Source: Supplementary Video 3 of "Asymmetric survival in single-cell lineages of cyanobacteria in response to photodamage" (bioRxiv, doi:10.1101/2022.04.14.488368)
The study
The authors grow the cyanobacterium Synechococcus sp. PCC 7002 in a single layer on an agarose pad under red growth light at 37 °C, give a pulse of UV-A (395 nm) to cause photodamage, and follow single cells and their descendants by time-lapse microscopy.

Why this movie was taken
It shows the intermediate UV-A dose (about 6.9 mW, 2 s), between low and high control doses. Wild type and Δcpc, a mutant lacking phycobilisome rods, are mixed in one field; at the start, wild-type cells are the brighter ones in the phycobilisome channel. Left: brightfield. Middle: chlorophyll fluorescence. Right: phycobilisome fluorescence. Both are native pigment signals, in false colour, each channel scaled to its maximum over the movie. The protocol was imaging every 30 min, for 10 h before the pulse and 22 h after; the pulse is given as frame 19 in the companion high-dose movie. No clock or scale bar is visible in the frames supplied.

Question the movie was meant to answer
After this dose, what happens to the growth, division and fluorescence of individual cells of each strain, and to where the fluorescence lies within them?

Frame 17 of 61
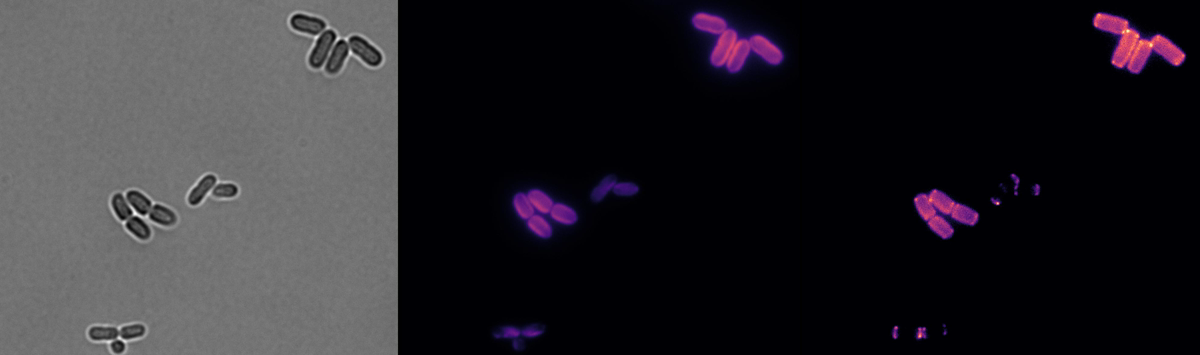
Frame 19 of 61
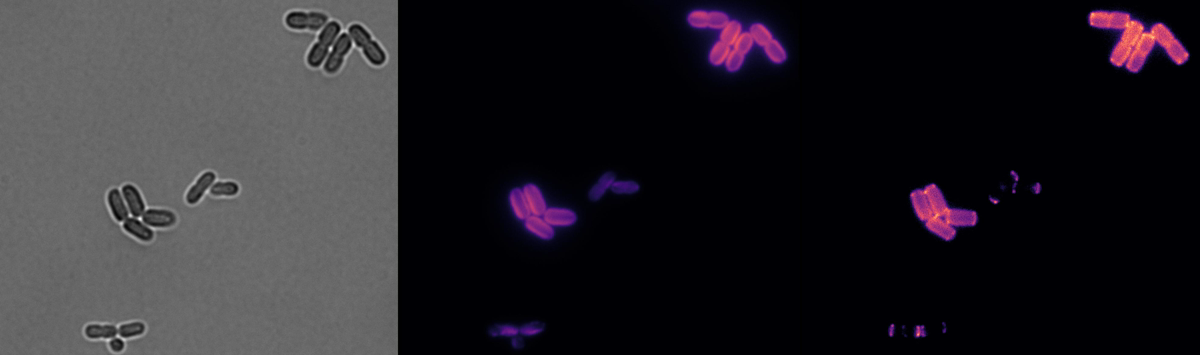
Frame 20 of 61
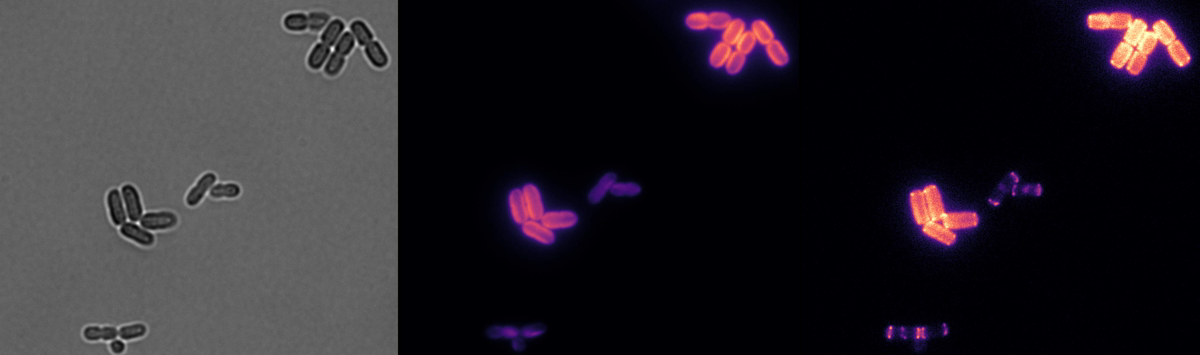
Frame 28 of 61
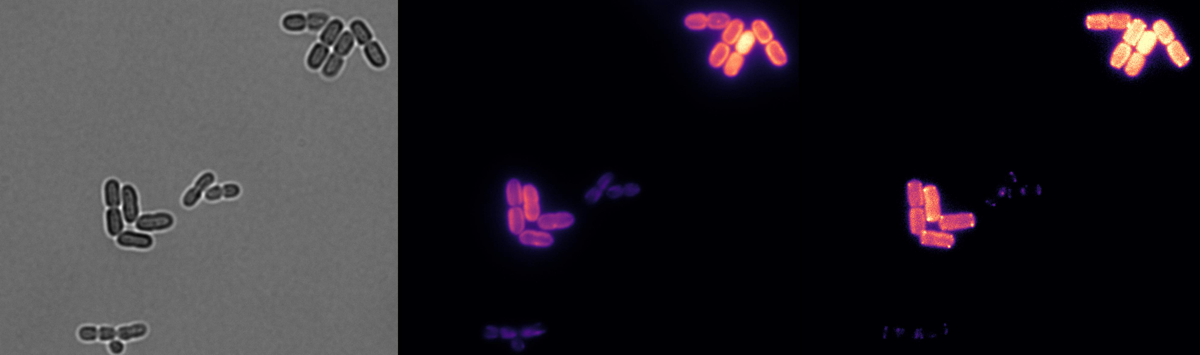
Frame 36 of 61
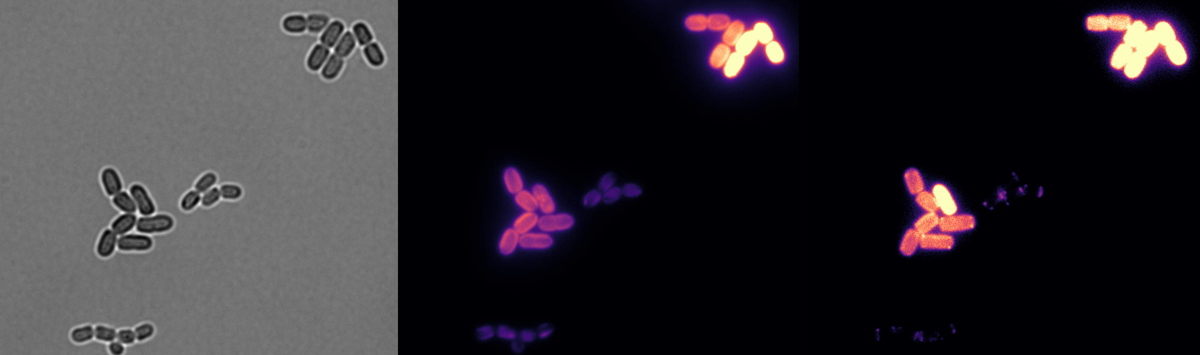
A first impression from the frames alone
How fast the post-pulse phycobilisome jump relaxes may forecast which cell survives. All four sisters jump together at frame 20. By frames 21-23 the future survivor is already among the dimmest, with a darker interior, while the sister lying against it stays brightest and is the first to flare and shrink (frames 31-35). The difference shows before any clear growth difference. Inference: fast relaxation may report antennae that have recoupled to working photosystems. The ranking of the other two sisters is not clear-cut, and only one cell survives.

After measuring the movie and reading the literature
Early glow fade tracks one survivor, not survival
After a damaging UV-A flash, the one cyanobacterium of twelve that went on dividing lost the largest share of its extra glow within one imaging interval, but four of four cells that survived a weaker flash kept as much of theirs as cells that stopped growing, so the fade is at best a clue within one dose.

The test this idea needs, early fade against fate in many sibling lineages at one dose, cannot be run here: there is one survivor among twelve wild-type cells. A wider version was run and failed. At low dose, 4 of 4 surviving cells keep 0.58-0.80 of their phycobilisome jump (0.37-0.60 after removing the pre-pulse trend), overlapping the three arrested siblings in the main movie (0.48-0.61; 0.31-0.54). Fade is therefore not a general marker of survival.

What is seen is narrower. When the pulse arrives, all four cells of the smaller colony brighten together (frame 20). One frame later the cell that will divide has kept 0.31 of its jump, its true sister 0.48, the right-hand cell 0.52 and the inner neighbour 0.61. Two corrections apply. In absolute brightness the survivor ties with the arrested right-hand cell. And the two cells lying side by side are not sisters; the survivor's sister is the bottom cell (frame 16; Fig. 3b). The survivor was not unusually dim beforehand, neighbour glow does not reverse the order, and growth separates only at frames 23-24. Chlorophyll gives the survivor the same lowest rank.

Arrested cells flare and bleach at very different times, which allows a graded test. Over 12 cells in two colonies, those keeping more of the jump flare sooner: rho -0.85 for phycobilisome at frames 22-23, -0.71 at frame 21, -0.87 for chlorophyll at 21, against -0.52 for pre-pulse phycobilisome. Part of this is a difference between colonies. Permuting within colonies gives p of 0.012, 0.056, 0.012 and 0.37 respectively, uncorrected, and in the larger colony alone the frame-21 phycobilisome residual is weak (rho -0.39). High-dose cells, none of which recover, keep about 0.98 of the jump, as the idea expects.

The paper's Fig. 3e-f plots these traces by fate. Soon after the pulse growing lineages run along the bottom of the band but overlap arrested ones; the text discusses only the later rise. Fig. 4 and Extended Data Fig. 3 show the same cells for other purposes. The nearest opened work elsewhere, PMC8393233, reports temporary phycobilisome decoupling on this time scale, without cell fates in the passages read. Six searches found no early-fade forecast.

My reading is that, within this field and dose, early fade probably reflects how badly a cell was hit. Recoupling of antennae is untested, and chlorophyll fades as much. The authors' raw data, with 10 asymmetric colonies of 19, could settle whether it forecasts anything.

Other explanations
1. Chance: the survivor had a 1 in 4 chance of ranking lowest of its colony. Not excluded by the survivor; the other 11 cells lower it. 0.3.
2. Survivor simply dimmer before the pulse: mostly rejected. At 18-19 L 111-115, sister B 106-112, arrested R 92-95. 0.1.
3. Neighbour glow: narrows the L-R gap (0.37 against 0.46) but keeps the order. 0.1 as main cause.
4. Shared optical effect at frame 20: partly real. Background rises 0 to 4 units, and delta-cpc jumps at every dose. Cannot by itself order cells.
5. Colony position or local dose: the 4-cell colony fades more than the 8-cell one (residual 0.51 against 0.80), so part of the 12-cell correlation is between colonies. The within-colony tests address this only with small numbers.
6. Fade as a consequence of resumed metabolism or growth: area is flat at 21-22, but earlier metabolic recovery cannot be seen.
7. Specific phycobilisome recoupling: not separable without lifetime, spectral or fluorescence-recovery data. 0.2 for part of the signal.

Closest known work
Nearest opened: the source preprint 10.1101/2022.04.14.488368. Same cells and signals, late flare linked to arrest. Left as new: early own-baseline fade ordered with later flare time, in 12 cells.
PMC8393233 (opened, passages): Synechocystis in high light, phases at 0-30, 30-120 and 120-360 min with temporary functional phycobilisome decoupling, single-cell imaging. Same time scale; no survival outcome in the passages read.
PMC3247844 (opened, passages): red against green autofluorescence sorts viable from non-viable Synechocystis. Native fluorescence marks present state; it does not forecast.
PMC2518951 (abstract only): light-induced energetic decoupling in red algal phycobilisomes. PMC7193368 (abstract only): violet light arrests bacterial growth.
Moore et al. 2020 (source reference 18; not found, not read).
Six searches, limited to titles and abstracts, found no report of early single-cell fade forecasting survival.

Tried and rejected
Absolute brightness as predictor: rejected, R ties with the survivor. Size of the jump: no useful relation to flare time (phycobilisome 20/base rho 0.25, chlorophyll -0.28). Dose-independent threshold: rejected on per-cell low-dose values. High-dose flare order: not useful, residuals are all near 1 and most cells flare close together, about frames 34-40; not tested statistically. Automatic segmentation of the 8-cell and high-dose colonies merged or cut cells, so 8-cell values come from hand-placed capsules and the high-dose value from a colony mask. Flare frames for I, R and B were read by eye. Pixel values are compressed 8-bit display indices: residual shares survive a linear offset but not a non-linear display, and ratios to baseline are not strictly comparable between movies. No duplicate frames seen.

